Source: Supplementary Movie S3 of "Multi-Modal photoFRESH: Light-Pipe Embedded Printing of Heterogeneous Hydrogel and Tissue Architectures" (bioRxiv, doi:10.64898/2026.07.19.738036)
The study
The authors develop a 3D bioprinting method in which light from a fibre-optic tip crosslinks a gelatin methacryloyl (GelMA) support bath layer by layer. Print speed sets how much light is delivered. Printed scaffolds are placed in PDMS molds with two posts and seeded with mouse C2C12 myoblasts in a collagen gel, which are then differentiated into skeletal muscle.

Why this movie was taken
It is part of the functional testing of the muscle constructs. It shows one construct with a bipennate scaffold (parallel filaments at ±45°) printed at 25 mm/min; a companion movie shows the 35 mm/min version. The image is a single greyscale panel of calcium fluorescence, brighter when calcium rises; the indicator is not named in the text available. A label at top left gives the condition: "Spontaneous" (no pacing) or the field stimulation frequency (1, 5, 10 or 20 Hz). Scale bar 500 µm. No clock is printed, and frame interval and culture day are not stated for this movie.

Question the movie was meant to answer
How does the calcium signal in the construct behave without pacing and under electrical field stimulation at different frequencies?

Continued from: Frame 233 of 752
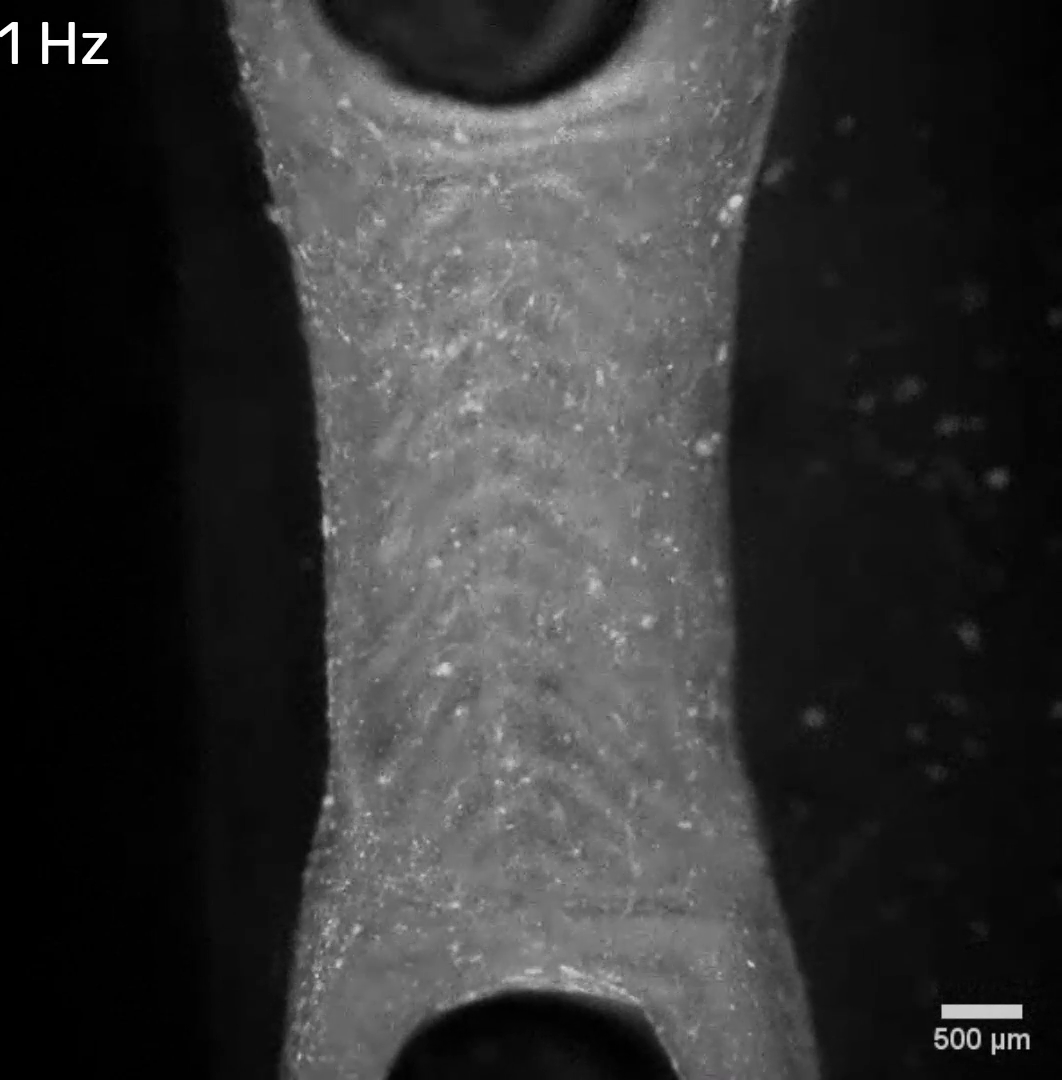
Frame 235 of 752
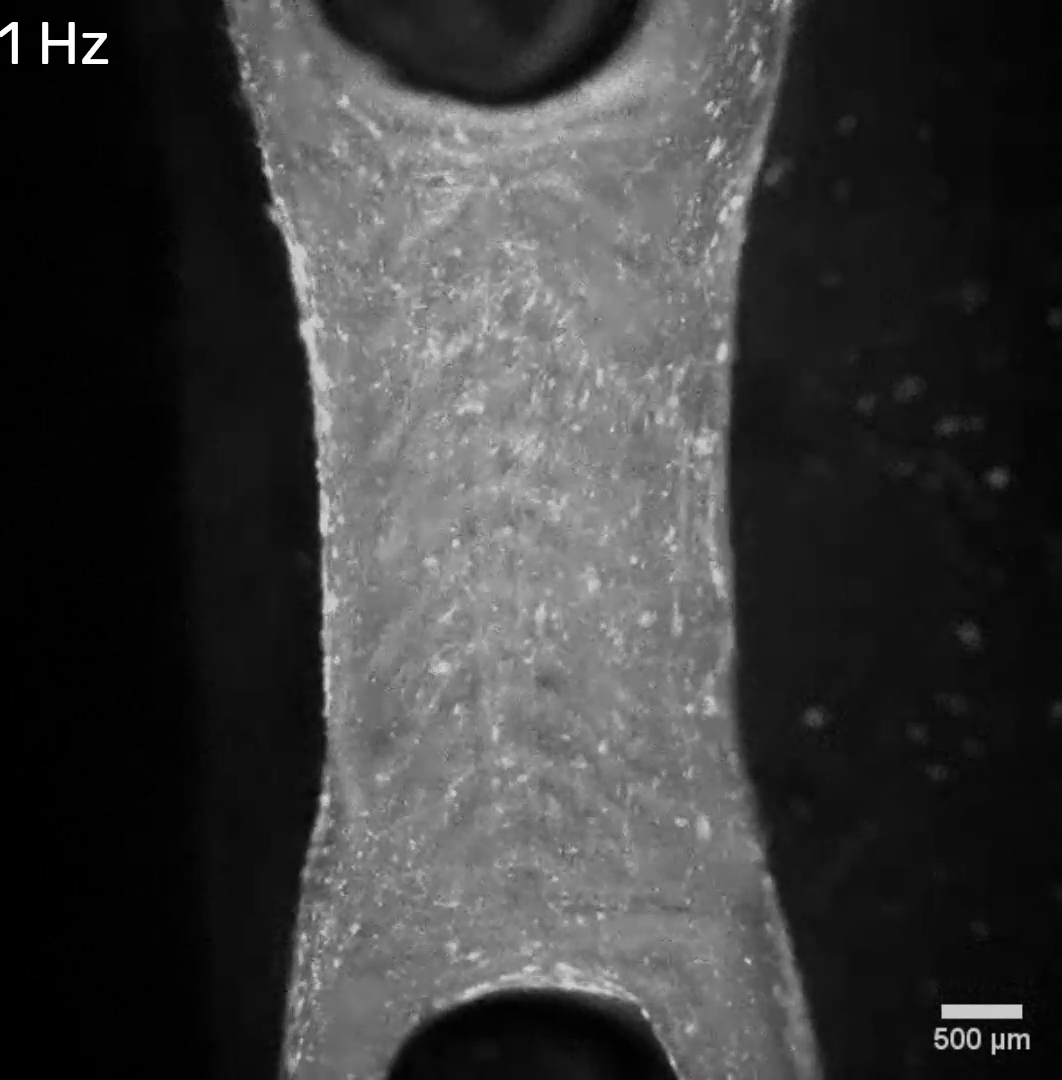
The muscle cells release calcium together a third time, and the regular timing now ties the response firmly to the pacing. Shared responses appear at about frames 175, 204 and 235, roughly 30 frames apart, as expected for one release per 1 Hz pulse if playback is real time at 30 frames per second.

Within two frames of rest, the left-edge cells form a nearly continuous bright strip, strips along the right margin light up, and short interior cells and those around the lower post join in. Similar regions respond each time, so at this rate the sarcoplasmic reticulum probably refills between pulses and the excitation machinery recovers.

The interior also brightens diffusely between resolvable cells, probably from responding cells below the focal plane, though scattered light may contribute. Several bright interior spots barely change, so those cells or debris are not following the pulse. With the spontaneous jerks gone, the pulse twitch is clearer: the lower tissue has moved about 14 µm toward the upper post and 12–17 µm sideways, while debris outside stays still.

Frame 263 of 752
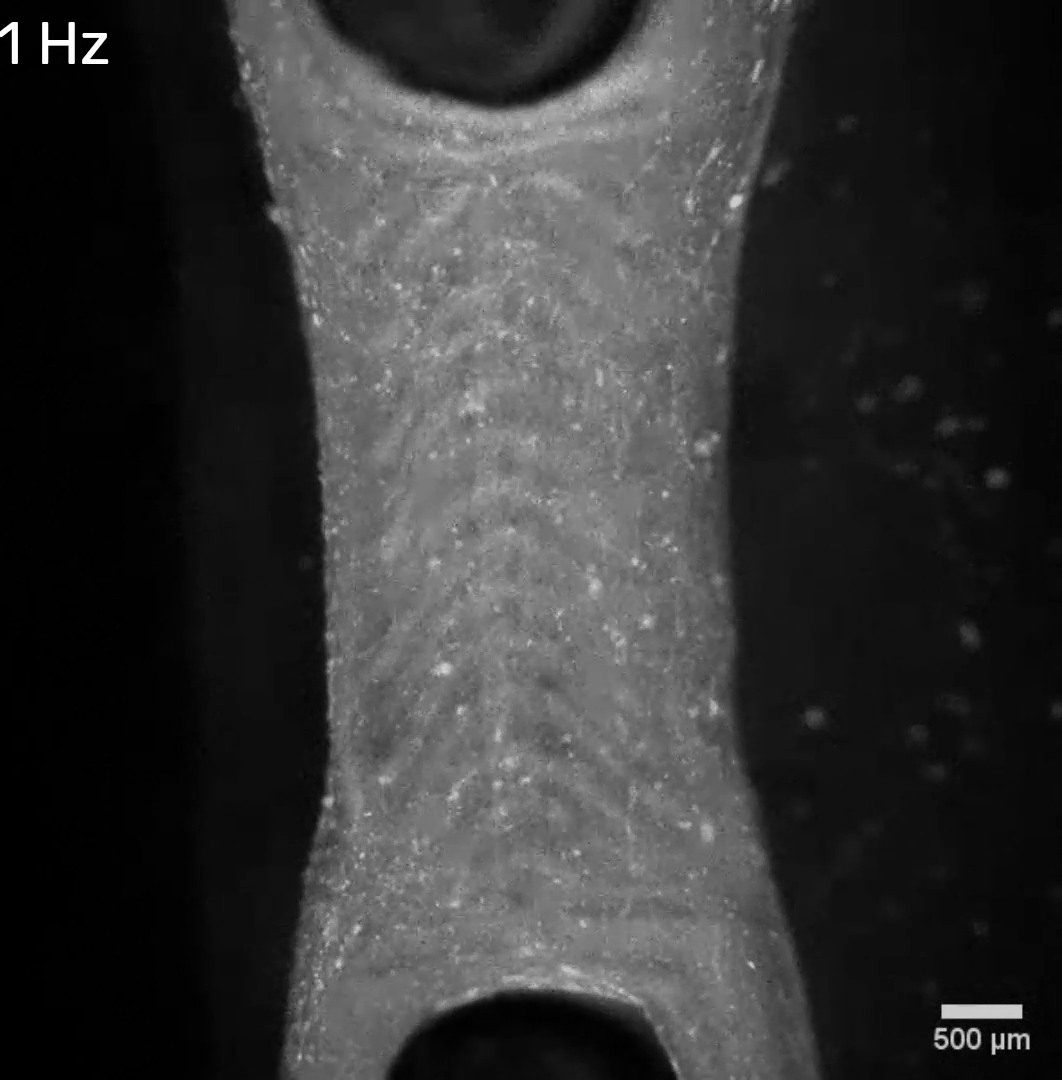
The muscle cells clear their third shared calcium release and return to rest, completing another pulse cycle with no sign that calcium is building up at 1 Hz. Most responding interior cells and the right margin have dimmed sharply by 239, while the left edge still holds about half its rise, falling to roughly a third by 241 and a sixth to a quarter by 243. The left-edge myotubes have therefore been the slowest to clear after every pulse so far.

No spontaneous firing of the long right-margin band appears between 243 and 263, so the rhythm seen earlier has stopped and the edges now wait for the pulse. Only small spots, such as one midway along the left margin, still flicker.

The twitch peaks about two frames after 235, when the lower tissue has moved some 18 µm toward the upper post, and it is largely over by 247. This delay behind the calcium signal is expected, since force follows calcium binding to troponin. The chevron bands remain visible while the cells rest, so they probably reflect resting dye signal or autofluorescence along the scaffold rather than activity.

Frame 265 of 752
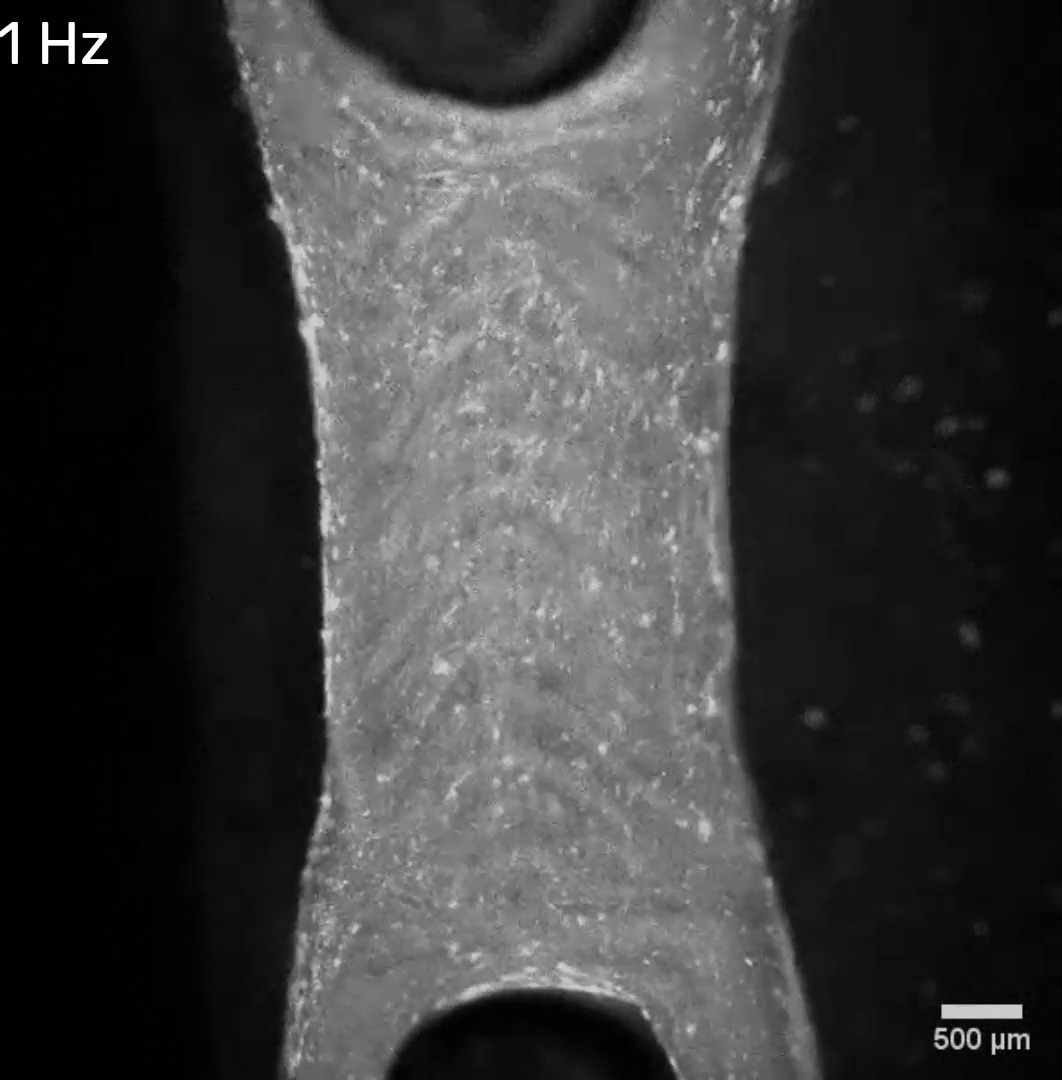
The muscle cells release calcium together a fourth time, about 30 frames after the third, so the construct appears to answer each 1 Hz pulse without a missed beat. The cells are at rest at frame 263. By 265 the left-edge strip, narrower strips near the right margin and many short interior cells are bright. Again no wave crosses the tissue, which fits direct depolarization by the field.

The interior responders form oblique as well as lengthwise streaks, so some myotubes probably follow the scaffold while others align with the tension between the posts. I see no obvious loss of responding regions, which argues against marked store depletion at this rate.

The lower half twitches with the release, moving roughly 8–14 µm toward the upper post and 10–13 µm sideways while debris outside stays put. It has done this with every pulse, so the calcium release is reliably coupled to contraction, although displacement alone does not give force.

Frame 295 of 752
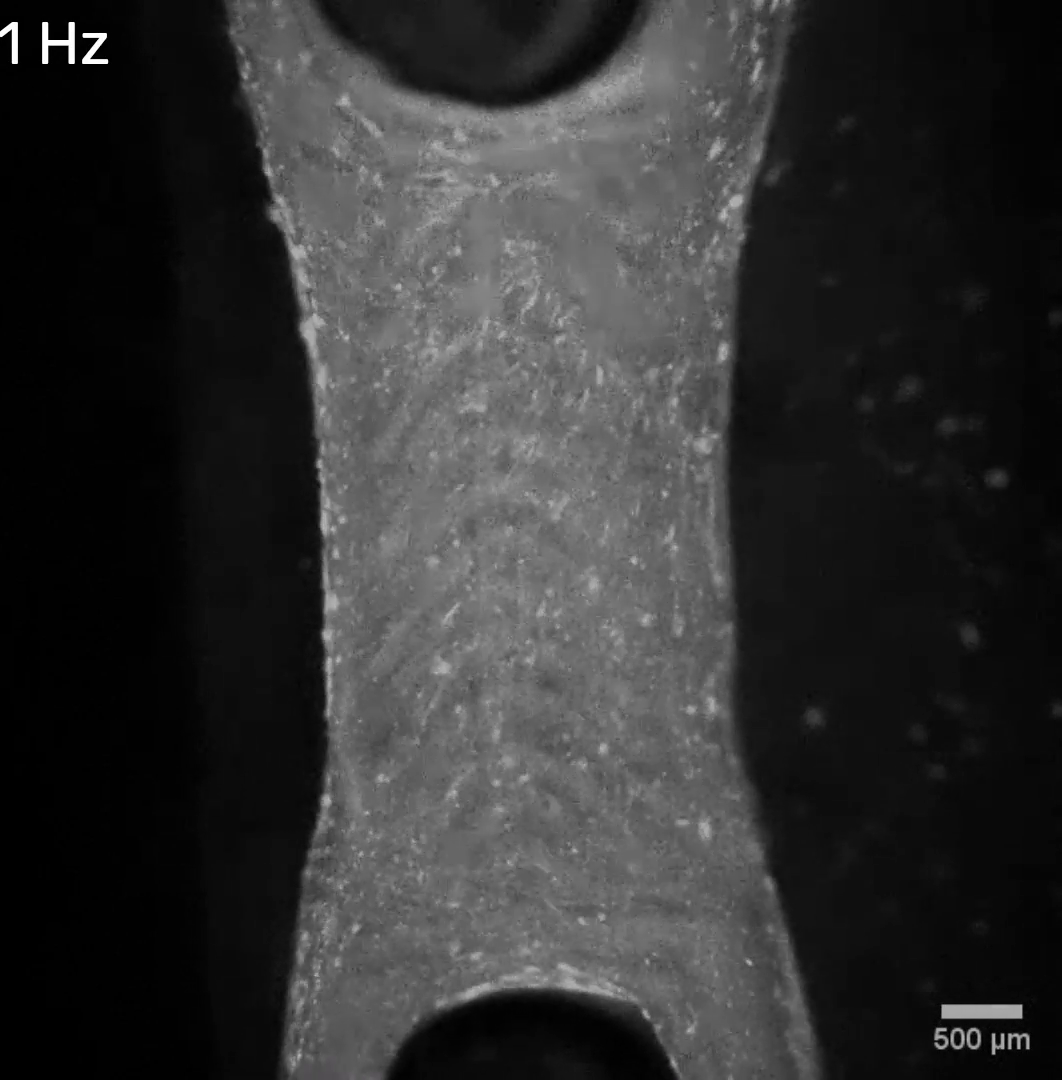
The muscle cells complete a fourth release-and-recovery cycle and fire together a fifth time, again about 30 frames after the last response. The release seen at 265 is followed by a twitch that peaks near 267, with the lower tissue about 20 µm closer to the upper post. By 269 calcium has dropped in most interior cells and along the right margin, while the left edge keeps about half its rise; by 275 the left edge is nearly down too. The slower left-edge clearance has now appeared in all four recoveries, which makes larger release or slower SERCA uptake there plausible.

Between pulses the margins stay dark apart from small flickering spots, including a short cell on the right margin near 290, so the earlier rhythmic firing of the right-margin band has not returned.

By 295 the left edge, right-margin strips and many interior cells are active again, and the lower tissue is starting to shift. The clip is fading out, as the dimmer scale bar shows, so the lower brightness is not evidence of weaker release. Responses spanning the same regions suggest stores still refill between pulses at 1 Hz.

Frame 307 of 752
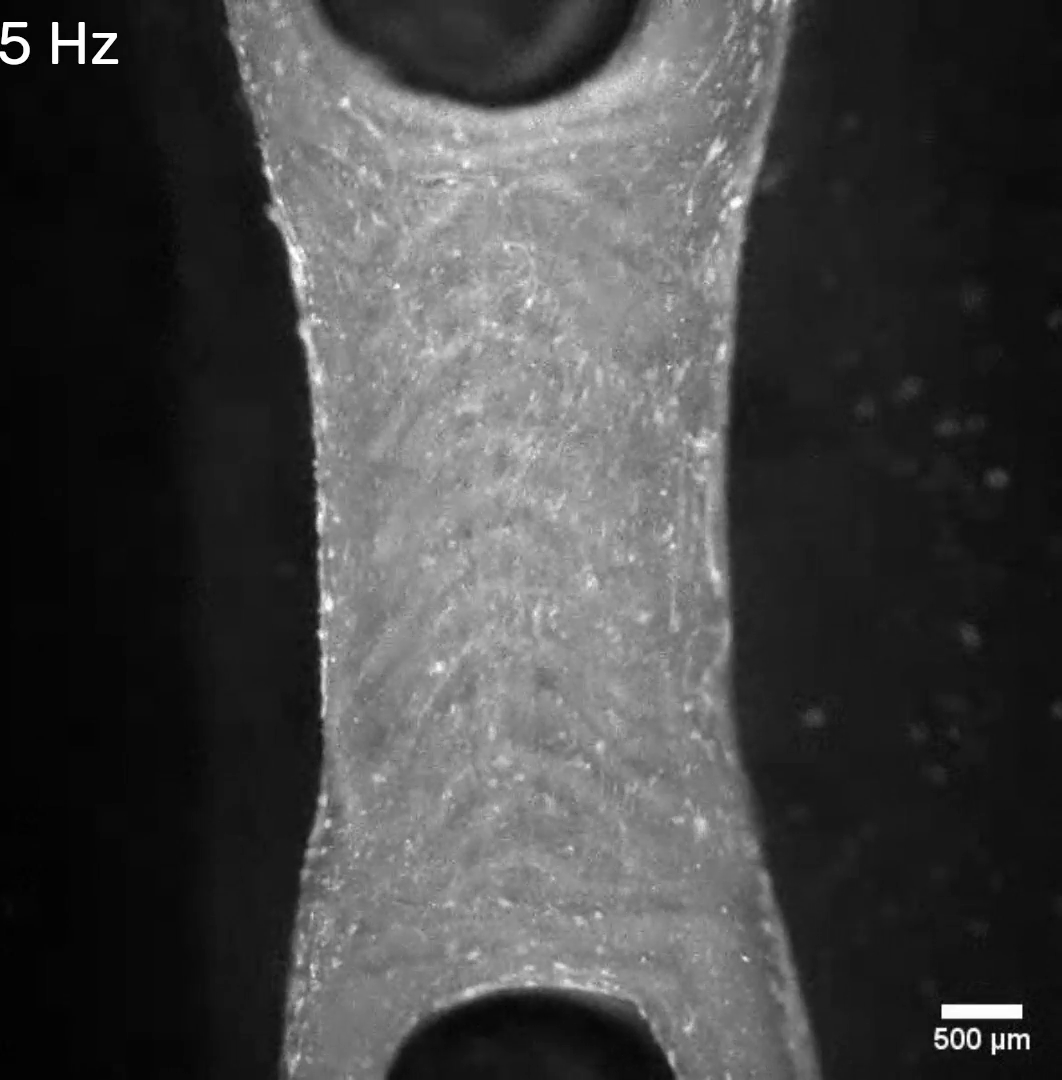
The construct is now paced at 5 Hz, and its muscle cells still release calcium together. The cut between clips hides the end of the fifth 1 Hz recovery and leaves the pause between conditions unknown. As the clip fades in, edge cells already stand out from the tissue at 303, lose that contrast by 305 and regain it by 307, so an earlier response was ending when the clip began. By 307 the left edge is a bright strip, lengthwise strips stand out near the right margin, and many short interior cells and those around the lower post are lit. These cells gain far more than the surrounding tissue, so the rise is real release and not only the fade.

The same regions respond as at 1 Hz, as expected if the field drives the same excitable cells. A smooth patch in the upper right interior again shows few responders, perhaps because it holds few mature myotubes near the surface.

In real time, pulses would come about every six frames, leaving SERCA roughly 200 ms to clear calcium. The twitch is plain: between 305 and 307 the lower tissue moves up to about 20 µm toward the upper post and some 25–30 µm sideways.

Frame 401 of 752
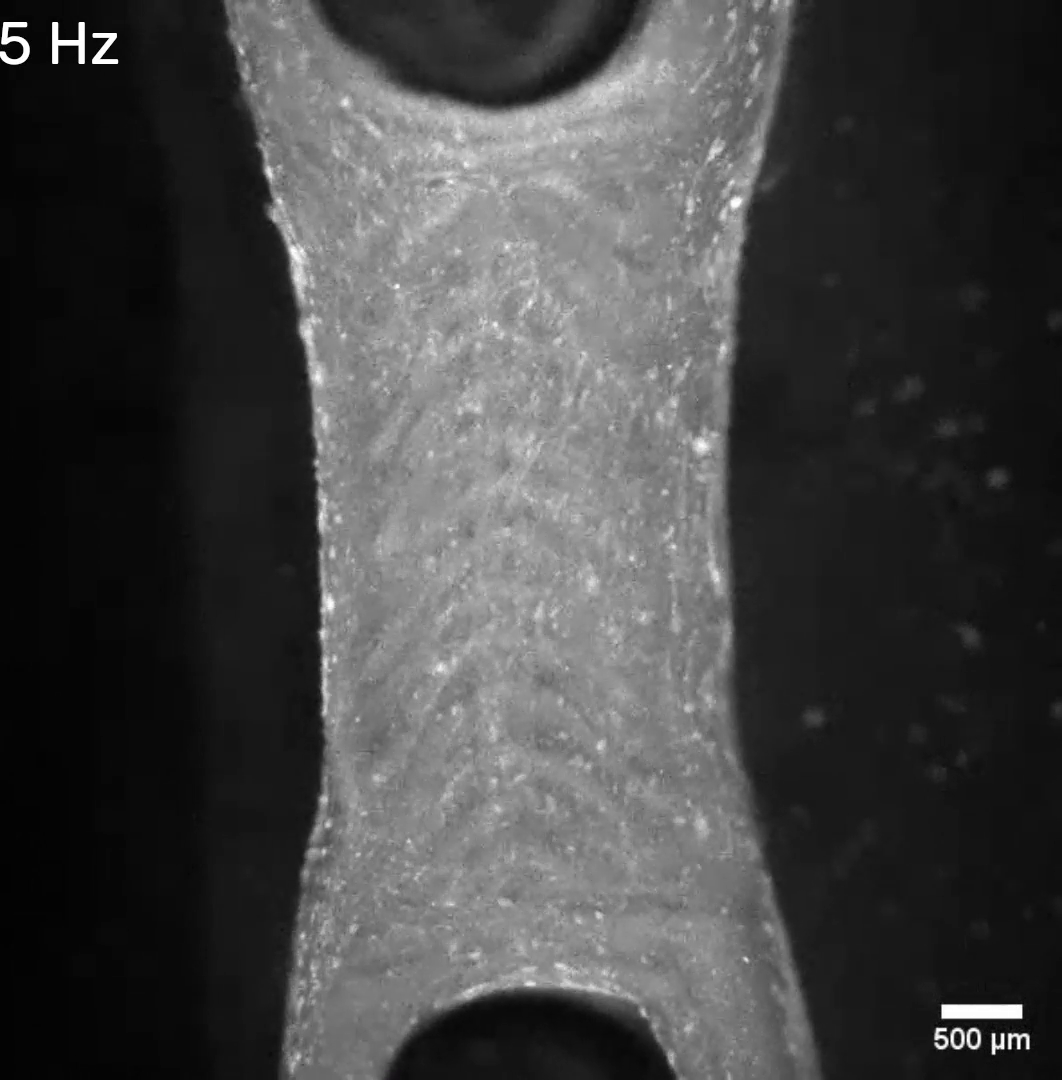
At 5 Hz the muscle cells release calcium once per expected pulse and clear it each time, so the transients have not fused. From 307 to 401 there are 16 shared responses about 6.3 frames apart (307, 313, 319, 325 and so on to 395 and 401), close to the six expected in real time, with no missed beat. Between them both edges and the interior fall to a stable low level, so SERCA is keeping up and calcium does not build up.

Clearance is faster than after the 1 Hz pulses: the left edge loses about half its rise in some two frames and nearly all within four, where it earlier kept half at four frames. Smaller release per pulse, faster SERCA uptake or briefer excitation could explain this.

The response at 401 still spans both edges and the interior, with fine oblique streaks along the scaffold bands, arguing against marked store depletion or loss of excitability. Every release brings a twitch: the lower tissue moves about 20 µm toward the upper post and about 20–30 µm sideways, then returns almost fully before the next pulse, while debris outside stays put.

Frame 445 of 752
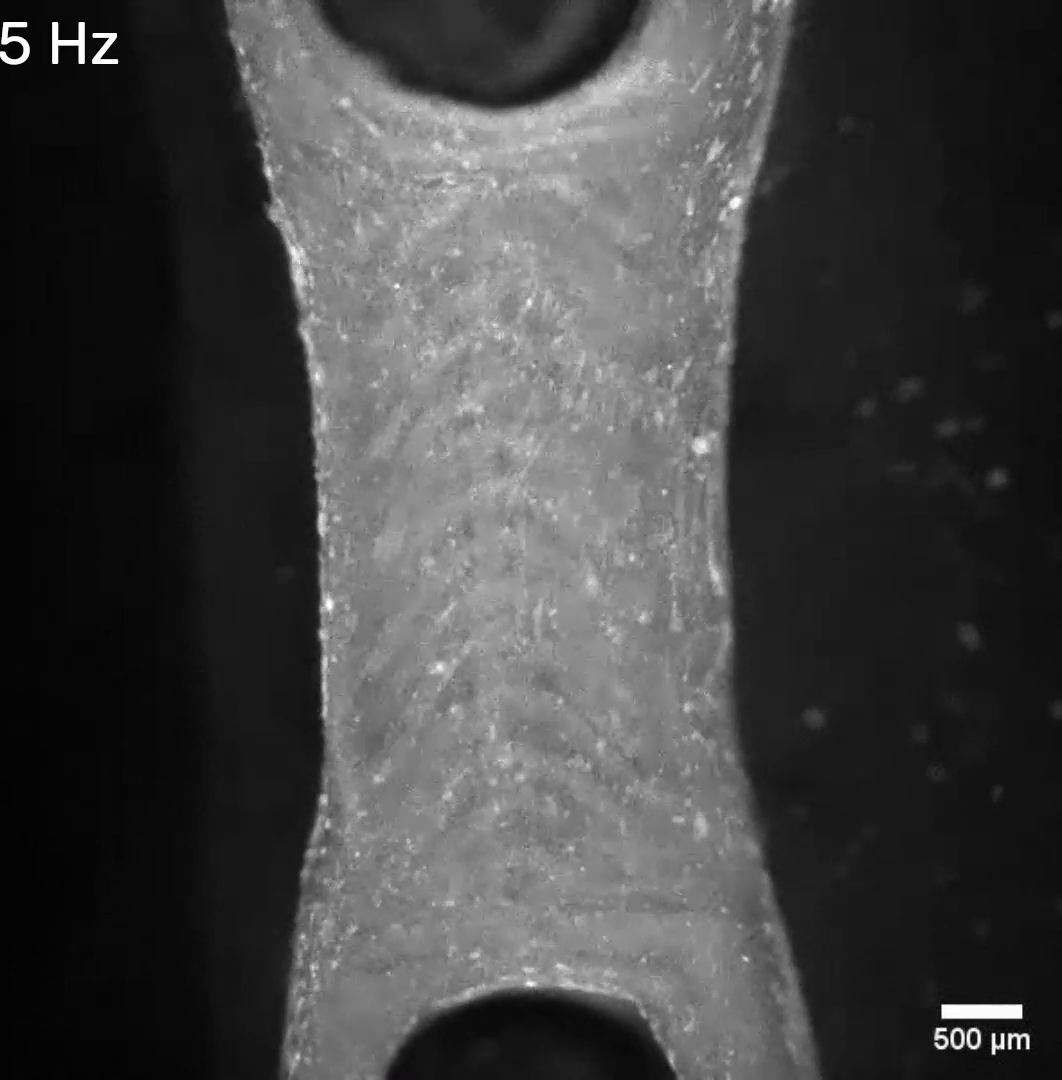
At 5 Hz the muscle cells keep answering every expected pulse and returning to a stable low level, which supports the view that SERCA keeps pace and tetanic fusion has not begun. After 401, shared responses come at about 407, 413, 419, 426, 432, 439 and 445, again roughly 6.3 frames apart, with the tissue dim in between, for example at 411, 423 and 443. No pulse appears to be skipped. Edges, short interior cells and cells around the lower post all take part, and the response at 445 is only slightly smaller than those early in the clip, so there is little sign of fatigue after more than 20 releases.

The tissue moves in step with calcium. In each cycle the bright cluster near the right margin shifts about 10 µm inward and 10 µm toward the upper post, and the lower tissue moves about twice as far, then both return before the next pulse. Contraction therefore relaxes between pulses as well, so these are separate twitches rather than a held contraction.

